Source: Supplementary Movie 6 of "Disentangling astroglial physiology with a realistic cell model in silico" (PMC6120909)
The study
The authors build a computer model of astrocytes, based on measured cell shape and physiology. To set the model's calcium properties, they also record spontaneous astrocyte calcium activity in the somatosensory cortex of living mice.

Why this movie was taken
Most of the in vivo recordings were made under anaesthesia; this one is the awake-animal example for comparison. Astrocytes of C57BL/6 mice express Lck-GCaMP6f, a membrane-tethered calcium sensor (brighter when calcium rises), delivered by AAV5 under the astrocyte promoter GfaABC1D. No drug or imposed stimulus is mentioned. Imaging is two-photon through a cranial window; the methods give a depth of 50-250 µm for the in vivo recordings. One panel, shown in false colour from dark (low) to bright yellow-white (high). Any red dots are marks added by the authors, not signal. Frame width 240 µm. The printed clock runs from 0 to 235.911 s over 300 frames, about 0.79 s apart. Individual structures are not labelled in the first and last frames.

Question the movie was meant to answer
What does astrocyte calcium activity look like in the cortex of an awake mouse, in space and over time?

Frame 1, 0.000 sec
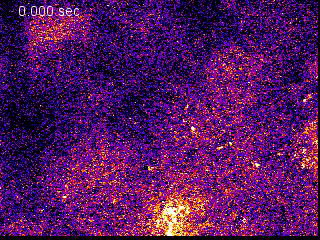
Protoplasmic astrocytes tile the mouse cortex in largely separate territories, typically about 50 µm across. Each has a soma, branches, endfeet on blood vessels, and a spongy mass of fine leaflets around synapses that light microscopy cannot resolve one by one. Lck-GCaMP6f is tethered to the plasma membrane, so it reports calcium mostly from this membrane-rich leaflet volume. Other work shows that calcium rises through IP3-receptor release from the endoplasmic reticulum, mitochondrial efflux and entry across the membrane. In awake mice, noradrenaline released during arousal or movement can also recruit many astrocytes together. The recording asks how much activity stays local and how much spreads when no anaesthetic damps these inputs.

At the start, Lck-GCaMP6f signal is grainy and moderate over most of the 240 µm field, so whether the network is at rest or partly raised cannot yet be told. One region at the lower edge is much brighter over roughly 30-40 µm, about the scale of one astrocyte's territory, and fainter patches of similar size lie elsewhere. A few spots only micrometres wide could be microdomains in fine processes. A single frame cannot separate raised calcium from strong sensor expression or dense membrane; only signals that rise and fall will show activity.

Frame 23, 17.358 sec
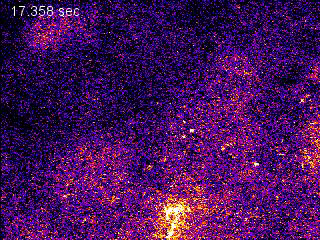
Over these 17 s the astrocytes finish a shared calcium rise that was already under way when recording began. Lck-GCaMP6f signal is highest in the first 2-5 s, in the upper-left territory near 3 s and in the core of the lower-edge astrocyte near 4-5 s. It then falls together in the upper-left territory, the leaflet volume between patches and the right side, and levels off by about 15 s, with no front moving from cell to cell. A fall that slows to a plateau is what pumps returning calcium to the stores and out of the cell would give. The largest micrometre-sized spots keep their brightness and sharpness while the tissue around them dims, so bleaching or a focus change explains it poorly, although image borders displaced by motion correction suggest the brain was moving.

The astrocyte region at the lower edge stays bright, but its surrounding haze shrinks, exposing a thin, hooked core that may be a branch or endfoot. Such persistence suggests sustained calcium or dense sensor-bearing membrane rather than a brief transient. The spots that stay lit in place are less likely to be microdomains; they may be sensor aggregates or autofluorescent granules.

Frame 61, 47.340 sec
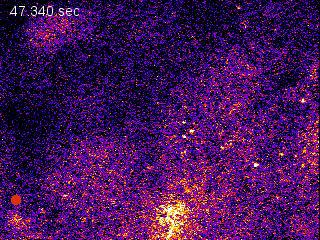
The astrocytes now produce their first clear local calcium events, while most of the network stays quiet. At about 32 s, a patch roughly 5-8 µm across lights up beside one of the persistent spots; it is absent at 27.6 s and gone by 37.1 s, so it lasted less than 10 s. At 47 s, a second patch, a little over 10 µm wide, appears near the lower left corner, where no such patch was visible 5 s earlier. The authors mark both.

The sites lie about 180 µm apart, probably in different astrocytes, and neither event visibly spreads, so each looks like an independent microdomain in a branchlet or leaflet cluster. Brief release from local stores or mitochondria, or calcium entry, could raise calcium there, with pumps and buffers confining it; the movie cannot say which. The neighbouring spot outlasts the first event unchanged, supporting its reading as a static deposit. The bright lower-edge region flickers in outline without a clear transient.

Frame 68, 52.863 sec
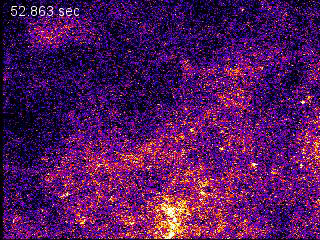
Many astrocytes now brighten almost together, a different pattern from the isolated microdomains. Until about 51 s the network is little changed, and the lower-left patch fades within one or two seconds of its peak, as expected for a confined event. Then, between roughly 51 and 53 s, Lck-GCaMP6f signal rises diffusely through the leaflet volume across the lower half and up the right side, spanning well over 100 µm and probably several territories. The upper-left cell rises in step with them, by about a fifth of its resting signal, while the tissue left of and around the central spots gains about twice as much. Recruitment is therefore graded, and no travelling front is visible.

The near-simultaneous rise suggests a shared input, perhaps noradrenaline released with arousal or movement, raising IP3 and releasing stored calcium in many cells; in other awake mice, startle does this through α1-adrenergic receptors (PMC6981284). Blank borders appear at the image edges as the rise develops, probably from motion correction, which fits the mouse moving. The central spots dim at the same time, but spots farther right stay sharp, so local tissue displacement may distort the centre without explaining the rise elsewhere.

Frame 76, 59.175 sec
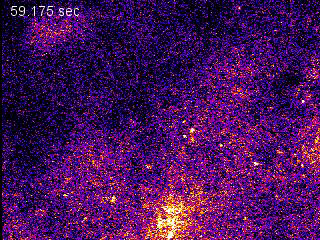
The shared astrocyte response peaks and subsides within this interval, and its parts peak at slightly different times. At 53.7 s, Lck-GCaMP6f signal is strongest in a band about 30 µm long between the lower-edge region and the quieter tissue above. The band is almost as bright at 54.4 s, when a patch of leaflet volume roughly 30 µm to its left reaches its maximum, and still holds more than half of its gain at 55.2 s. This could be calcium spreading leftward, but two sites peaking one frame apart after a common input fits equally well.

The band, the patch and the surrounding haze then fade until about 58-59 s. The persistent central spots are sharp from 56 s, and the band takes 2-3 s to decay rather than vanishing in a frame, so this decline is hard to blame on defocus or displacement. It favours real calcium, probably cleared by pumps into stores and out of the cell. The upper-left territory follows the same course, peaking near 54 s at about a quarter above rest and recovering by about 59 s, so it responds weakly but without delay.

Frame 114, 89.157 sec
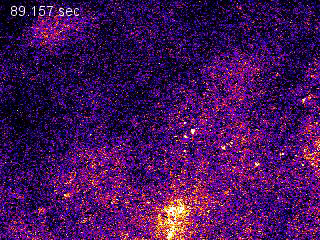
Astrocyte activity returns to small, local events as the network stays without a second shared rise. At 63.9 s the territory at the lower edge extends Lck-GCaMP6f signal sideways from its bright core along a band roughly 35-40 µm long. The band is much weaker at 59.2 s and has largely faded by 69.4 s, while the persistent spots stay sharp. This favours a calcium rise in a branch or leaflet cluster of one cell, cleared within seconds.

At 69.4 s a patch about 5 µm wide lights up in the leaflet volume on the right, confined to a single frame. It is probably a microdomain, though a brief focus shift could expose a static spot. The authors mark a site within about 10 µm of it at 75-77 s, where only a speck a few micrometres wide stands out, at 76.5 s.

The authors also mark the lower-edge region from about 73 to 88 s. Within that time a discrete focus, of the order of 10 µm, brightens against the flank of the core from about 75 to 77 s and is gone by 78-79 s, well above the usual flicker. It is probably a microdomain in a branch next to the core, on a high baseline; the rest of the marked period shows little change.

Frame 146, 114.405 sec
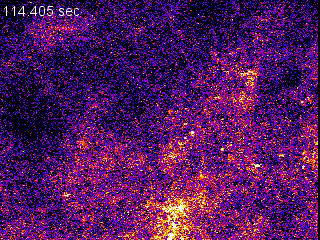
Astrocytes produce another confined calcium event, then a second broad rise begins. At 101.8 s a patch roughly 7 µm long lights up about 20 µm from the persistent central spots. It is absent at 97.8 s, stronger at 105.7 s and nearly gone by 110.5 s. The static spots stay lit and the surrounding tissue stays quiet, so this is probably a microdomain in a branchlet or leaflet cluster, and the authors mark it.

From about 113 to 114.4 s, Lck-GCaMP6f signal rises across the leaflet volume of much of the centre, right and lower half. It is strongest in separate patches 10-20 µm wide, just below the central spots and farther to the upper right, while the left side and the upper-left territory have gained only slightly. This resembles the response near 53 s and suggests another shared input, possibly noradrenaline, with local differences in sensitivity. A blank edge again hints at movement, but the spots remain visible, so defocus alone is unlikely to explain the rise.

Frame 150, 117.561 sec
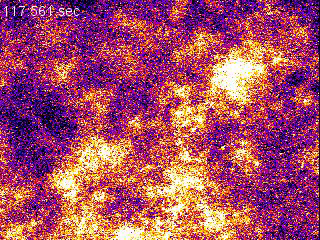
Astrocytes across nearly the whole field now join a calcium surge much larger than the one near 53 s. At 115.2 s, Lck-GCaMP6f brightens in separate foci: the upper-right patches, a band about 30 µm long below the central spots, and leaflet volume farther left. The upper-right foci merge by 116.8 s, and by 117.6 s they fill a patch 35-40 µm across, about one astrocyte's territory, where the display saturates and hides the peak.

Distant sites reach half their rise within about 2.5 s of each other, with no consistent direction across the field, so a common input such as noradrenaline still fits best. The stepwise filling of each territory suggests that IP3-triggered release recruits neighbouring stores through calcium-induced release. The upper-left cell climbs more slowly: its signal rises clearly from about 116 s and has doubled by 117.6 s, where the upper-right cell has already more than quadrupled. It may receive less drive or release calcium less readily. Tissue motion may blur outlines, but is unlikely to produce so large a gain. The dark gaps that remain are probably unlabelled neuronal somata or vessels.

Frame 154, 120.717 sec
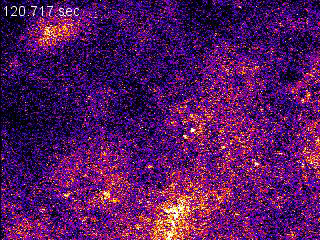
The astrocytes end their shared surge quickly, with most of the network falling within about 2.5 s. The upper-right territory still saturates the display at 118.4 s, dims sharply by 119.1 s and is close to the background haze by 120.7 s. The central and left foci fall over the same period, leaving only weak residual Lck-GCaMP6f signal in the right and lower leaflet volume. Such synchrony suggests that the common drive has ended and that pumps are returning calcium to stores and out of the cells.

Two sites run late. The upper-left cell keeps rising to a peak at 119.1 s, nearly three times its resting signal and about 1.5 s after most of the field, and is still at twice rest at 120.7 s. A process at the right edge also peaks at 119.1 s, beside a static spot that stays visible. Slower store release or weaker local clearance could hold them up. Bright haze partly hides the central spots at the peak, but the largest remains detectable and spots farther right stay lit, so a small displacement is possible without explaining either the fall or these late peaks.

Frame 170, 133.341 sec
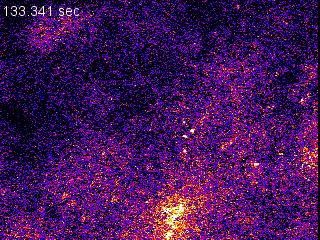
The astrocytes finish clearing calcium and the network settles back to rest, with no new event. After the fast collapse, the remaining Lck-GCaMP6f signal in the right-hand and left leaflet volume fades more slowly, mostly by about 124.7 s, then changes little. A slow tail is expected as pumps refill the stores and export the last of the calcium, with the sensor's own unbinding adding some delay.

The upper-left territory is the last to recover: it loses its excess steadily from 120.7 s to about 124 s and then remains a faint patch at its resting level, while the central spots stay sharp. The smooth decline at constant focus is what clearance of a late calcium response would give.

The lower-edge core barely changes, consistent with its high baseline. The quiet could reflect partly depleted stores or inactivated IP3 receptors after the surge, but similar lulls occurred earlier, so it may simply mean no new input.

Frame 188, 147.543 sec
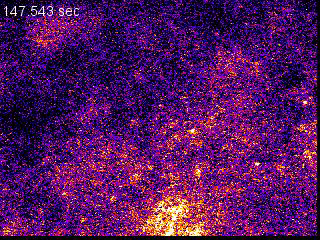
The astrocytes stay at rest for about 10 s, then begin a third shared calcium rise, led by the cell at the lower edge. Most of the network changes little until about 146 s, but from 144.4 to 146.0 s a focus of the order of 10 µm lights up against the flank of the lower-edge core. By 147.5 s that region has broadened, and leaflet volume is brighter through the centre, right and lower left, including the upper-right territory that saturated in the last surge. The upper-left cell joins too, gaining about a third over rest, much like the left and right tissue.

No front links these regions, so another common input, perhaps noradrenaline with movement, fits best; the lower-edge cell may simply respond first. Blank borders accompany the rise, suggesting tissue displacement, and some central spots dim while one of them and one farther right stay sharp, so motion may contribute locally but does not explain the whole gain.

These cells respond again about 30 s after a large surge. In other mice that ran twice within 30 s, the second astrocyte response was diminished (PMC10278990), so store depletion or IP3-receptor inactivation has here at least partly recovered, and the lull probably reflects a lack of input.

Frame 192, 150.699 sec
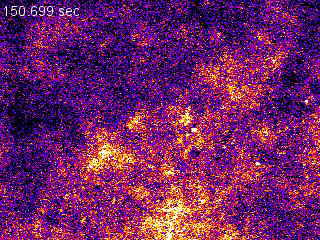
The astrocytes turn the faint rise into a clear third shared calcium response, building from scattered foci. Lck-GCaMP6f signal stays diffuse in most territories until about 148.3 s. At 149.1 s the lower-edge cell lights up on both sides of its core, over more than 60 µm, as a focus 15-20 µm across ignites left of the central spots and a smaller one appears in the upper-right territory. The left focus merges into a band by 149.9 s, while a new focus appears about 45 µm farther left; by 150.7 s it has become a cluster about 35 µm wide. Passing one wave between them would need over 50 µm/s, faster than the roughly 10-20 µm/s measured for astrocyte waves in culture (PMC5640625), so separate stores igniting under a common input fits better.

The upper-right territory fills more steadily, to roughly 40 µm. As in the previous surge, its growth suggests calcium-induced release.

A central spot and one farther right stay sharp, which argues against defocus. The upper-left cell holds the modest rise it began earlier, about a third above rest; it loses its outline because the tissue around it brightens faster, not because it dims.

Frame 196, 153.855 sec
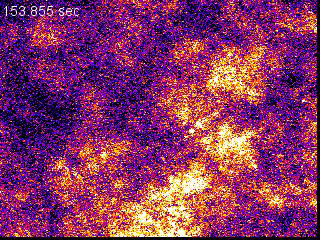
The astrocytes carry the third shared response through a relay of peaks, some territories beginning to clear calcium while others are still rising. The left cluster and the leaflet volume around the central spots, about 30 µm wide, both peak at about 152.3 s, and tissue at the far left follows at 152.3-153.1 s. The upper-right territory is brightest at about 153.1 s, and a band to the right of centre and a focus above the lower-edge region at 153.1-153.9 s. By 153.9 s these right-hand and lower sites dominate, while the left cluster has lost about a third of its gain and remains well above rest.

The peaks drift rightward by only a second or two, activity on the left also shifts farther left, and several sites rise together, so no single wave explains it. A common input, probably noradrenaline, with different delays to store release fits better; centre-to-right spread within a cell or through gap junctions remains possible. Local tissue motion may contribute to the shapes.

The upper-left cell also takes part: its Lck-GCaMP6f signal climbs from 152.3 s to nearly twice its resting level at 153.9 s, about a second after the upper-right territory peaks.

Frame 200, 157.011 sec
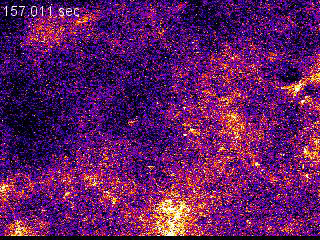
The astrocytes end the third shared response territory by territory. By 156.2 s the upper-right cell has lost most of its Lck-GCaMP6f signal, while the band right of centre decays more slowly and keeps a weak residue at 157.0 s. The focus above the lower-edge region fades too, leaving a bright patch about 25-30 µm wide, consistent with that region's high baseline. Pumps probably clear calcium everywhere, with the staggered peaks and local release setting when each territory falls.

As the others quieten, an astrocyte near the right edge lights up. A short streak at 155.4 s becomes, by 157.0 s, a branched process nearly 30 µm long that skirts a dark round profile, perhaps a vessel or a neuronal soma. A process in the same place was brightest as the second surge fell, and the static spot beside it stays visible throughout. An endfoot or branch responding late is therefore more likely than one moving into focus, although borders shift and the central spots blur meanwhile.

The upper-left cell loses little of its gain while the upper-right cell falls, so its response outlasts theirs.

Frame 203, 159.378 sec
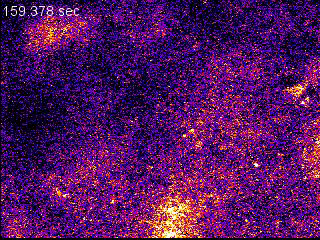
The astrocytes keep clearing calcium after the third shared response, but the upper-left cell holds its calcium up. Lck-GCaMP6f signal falls in the band right of centre and in the lower-left leaflet volume, leaving weak haze by 159.4 s. Meanwhile the upper-left territory dips slightly at 157.0 s and then recovers to about twice its resting level by 157.8-159.4 s, although its neighbours dim and the central spots are visible again. It had already risen with the main response near 154 s, so this is a prolonged or double response, lasting at least 5 s beyond the peaks elsewhere, rather than one that starts late. Repeated local release or slow clearance could sustain it.

The right-edge process shrinks from a long streak to a patch about 15 µm wide. At 158.6 s, a hooked process nearby and a short arc across the dark profile appear, both gone 0.8 s later. The neighbouring static spot stays in place, so the gradual fading of the streak is probably mostly clearance. The hook and arc are too brief to decide between microdomains and tissue motion.

The lower-edge region stays bright, as at rest.

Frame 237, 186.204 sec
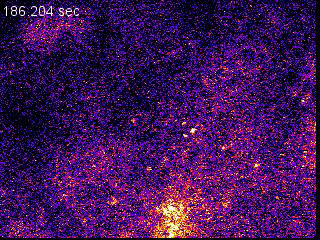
The astrocytes finish clearing calcium after the third shared response and return to sparse, local activity. Lck-GCaMP6f signal in the right-hand and lower-left leaflet volume is weaker by 164.1 s, then changes little. The upper-left cell stays near its maximum until about 161 s, then drops within about 2 s and settles to a faint patch. Its fall while the central spots stay visible supports real clearance at the end of a prolonged calcium response.

The right-edge process falls abruptly after 160.2 s, and a small static spot beside it remains. Calcium clearance is the likelier cause, though part of the process could still have left focus.

From about 166 to 170 s the authors mark a weak patch, roughly 10 µm wide, in the upper-right territory. It is slightly brighter than before and after, so it may be a microdomain, barely above the noise.

The lower-edge core stays bright. At 186.2 s a blank border again hints at movement, but no broad rise accompanies it, so displacement alone need not brighten the network.

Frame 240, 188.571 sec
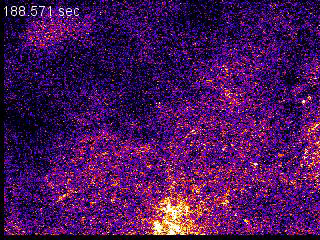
The astrocytes begin a fourth shared calcium rise, and the lower-edge cell again leads. At 187.0-187.8 s a focus of the order of 10 µm brightens beside its core, on the same flank that lit up before the third response, and weakens as the rest of the field rises. Lck-GCaMP6f signal then climbs gradually through the leaflet volume left of centre, across the middle and into the upper-right territory, clearest by 187.8-188.6 s. The upper-left cell gains slightly, in proportion to the left-hand tissue. With no visible front, a common input such as noradrenaline again fits best, with the lower-edge flank perhaps the most excitable site.

The astrocyte at the right edge brightens over roughly 35 µm from 187.0 s, partly because tissue displacement brings more of it into view. The central spots fade by 188.6 s while two spots farther right remain visible, so uneven focus may add to the apparent gain, and displacement could also favour the lower-edge focus.

The blank border at 186.2 s now looks like possible early movement before this rise. In other mice, astrocyte calcium peaks with a lag of about 2-8 s around locomotion (PMC10278990), which would suit neuromodulator release followed by IP3 signalling, but behaviour was not shown.

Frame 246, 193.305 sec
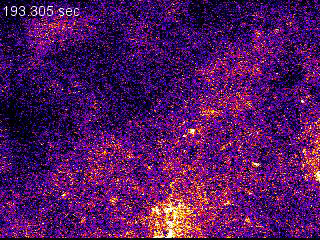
The astrocytes turn the diffuse rise into a fourth shared calcium response, brief and weaker than the third. Leaflet volume left of centre, the band near the central spots and the upper-right territory all pass half of their rise at about 190.1 s, when two foci about 15 µm across stand roughly 55 µm apart on the left. The left cluster and band peak at 190.9 s and the upper-right territory about a frame later, as the left foci blend into haze; it never fills and saturates as before.

A one-frame difference is too small to read as a direction. The response is strongest left of centre, like the modest one near 53 s rather than the two larger surges, which recruited the upper-right cell strongly. Weaker drive may reach only the sites where stores release readily, again probably under a common input; partly refilled stores could also limit it.

The main central spot is visible again from 189.4 s and sharp at 193.3 s, so the later fading is probably calcium clearance. The right-edge astrocyte gains about three quarters over rest at 190.9-191.7 s, supporting a genuine response there. The upper-left cell peaks with the rest at about 190.9 s, gaining about a third.

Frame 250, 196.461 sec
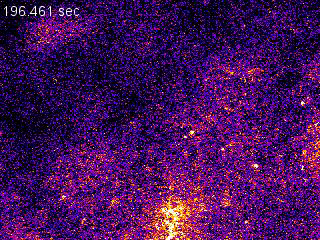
The astrocytes wind down the fourth shared response within a few seconds, as pumps probably return calcium to the stores and out of the cells. Lck-GCaMP6f signal falls in the leaflet volume left of centre and across the middle, and the band beside the central spots is lost by about 194.9 s. The main spot stays visible throughout, so clearance explains the decline better than defocus.

As the upper-right territory dims, a patch roughly 8-10 µm wide brightens within it at 195.7 s, and at 196.5 s weaker signal remains there and just to its left. This may be a last local release as the shared drive wanes, though it is close to the noise. The right-edge astrocyte is back near its resting brightness by about 195 s, so it clears about as fast as the others; it looks bright because its resting signal is high.

The upper-left cell has also returned close to rest by 194.9 s. It therefore follows the common time course here, without the prolonged phase seen in the third response. The lower-edge region stays bright but loses some surrounding haze.

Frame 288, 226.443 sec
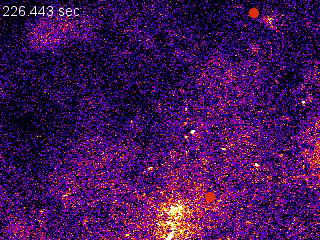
The astrocytes return to rest after the fourth shared response, and for about 30 s show no further broad calcium rise. Lck-GCaMP6f haze in the upper-right territory weakens slightly by 201-207 s, then little changes. The upper-left cell stays at its resting level throughout, with no second phase; perhaps the weaker drive was too small to trigger one.

Local signalling continues. From about 203 to 206 s a small patch brightens weakly in the upper-right territory, beside a mark placed by the authors, probably a microdomain near the limit of detection. At 224.9 s a patch lights up in the quiet upper-right tissue; it is absent at 224.1 s, reaches roughly 5-10 µm across by 225.7 s and is still bright at 226.4 s, while the main static spots remain sharp. It is probably a microdomain in a branchlet or leaflet cluster, and the authors mark it. They also mark a site beside the lower-edge region from 226.4 s, where no change is yet clear of the noise.

The right-edge astrocyte stays at the brightness it showed before the response, so this is its resting signal, from high baseline calcium or dense sensor-bearing membrane.

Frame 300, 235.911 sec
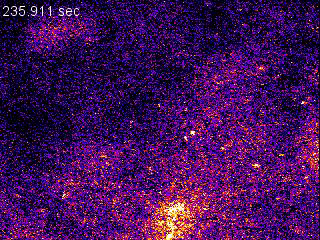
The astrocytes end the recording at rest, with only local calcium activity. The microdomain in the upper-right tissue is fading at 227.2 s and gone by 228.0 s, about 3 s after it began, so pumps and buffers probably confined and cleared a small calcium load. The lower-edge astrocyte then extends Lck-GCaMP6f signal about 15-20 µm sideways from 227.2 to 229.6 s, withdrawn by 231.2 s. This suggests a brief rise in a branchlet or leaflet cluster beside its bright core, at the site the authors mark over the same seconds.

The upper-left and right-edge cells change no more than their usual flicker. A tiny spot in the upper-right territory at 235.9 s cannot be followed further.

Overall, this awake cortex shows sparse microdomains punctuated by four shared responses, peaking near 54, 118, 153 and 191 s, after what looks like the tail of another at the start. They differ in strength and in how far each cell joins, consistent with a common arousal-related input acting on unevenly responsive astrocytes, though neither noradrenaline nor behaviour was measured here.

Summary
Protoplasmic astrocytes fill the cortex with fine leaflets around synapses. Calcium can enter these from stores, mitochondria or outside the cell, and pumps then remove it. Lck-GCaMP6f reports this mainly from the membrane-rich leaflets. Here the network was mostly quiet, with confined events about 5-10 µm wide, lasting up to about 8 s (about 32, 47, 69, 102 and 226 s), and brief rises beside the lower-edge core (64, 76 and 228 s).

Four shared responses interrupted this, after the tail of what looks like an earlier one in the first 15 s. The first, peaking near 54 s, was modest. The second, near 118 s, was the largest and filled the upper-right territory. The third, 148-157 s, passed through staggered foci. The fourth, peaking near 191 s, was weak again. Most areas recovered within seconds, while a few sites stayed raised longer. Distant sites rose almost together without a consistent direction, so a common input, perhaps noradrenaline raising IP3, is likelier than a single wave. Calcium-induced release may then enlarge local foci. Tissue movement complicates exact timing.

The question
The movie answers partly. In this awake cortex, astrocyte calcium activity is sparse and local most of the time, as in the quiet views at 89.157 and 235.911 s and the microdomains at 101.8 and 226.4 s. It is punctuated by brief shared responses that recruit the whole field unevenly: 53-55, 115-118, 149-156 and 189-192 s show this best. Their peaks are roughly 35-63 s apart. The authors suggest that such region-wide rises reflect motor or sensory activity, but this movie does not record either. Their anaesthetised example shows confined patches and field-wide brightness varying by only a few per cent, against a near doubling here; it is a different field and lasts only 25 s, shorter than the gaps between responses, so it cannot settle the comparison. Noise, display saturation and focus shifts leave the smallest events and true peak sizes uncertain.

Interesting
First, the upper-left astrocyte joined all four responses, but in the second it peaked about 1.5 s after most of the field, and in the third it stayed near its maximum until about 161 s, some 7 s after most peaks. A process at the right edge was also late in both. These sites may release repeatedly or clear slowly when drive is strong. Confidence is moderate for the timing, low for the cause. Repeated arousal trials with a calcium-independent second fluorophore, then IP3R2 deletion, would test it.

Second, a focus of the order of 10 µm on the flank of the lower-edge core lit up about 2-3 s before the broad rise in the third and fourth responses, and alone near 76 s. It may be an unusually excitable site. Confidence is low to moderate, because tissue displacement came at the same times. Mapping onsets over many responses, alongside a noradrenaline sensor, would separate these.

Third, the two weaker responses were strongest in the same tissue left of centre, while the two stronger ones recruited the upper-right cell heavily. Graded drive reaching different sites at different thresholds would explain this. Blank image borders accompanied the shared rises and the opening decline, and may mark movement linked to arousal. Confidence is low, from four responses. Locomotion and pupil recording, with adrenergic blockade and volumetric imaging, would test this.

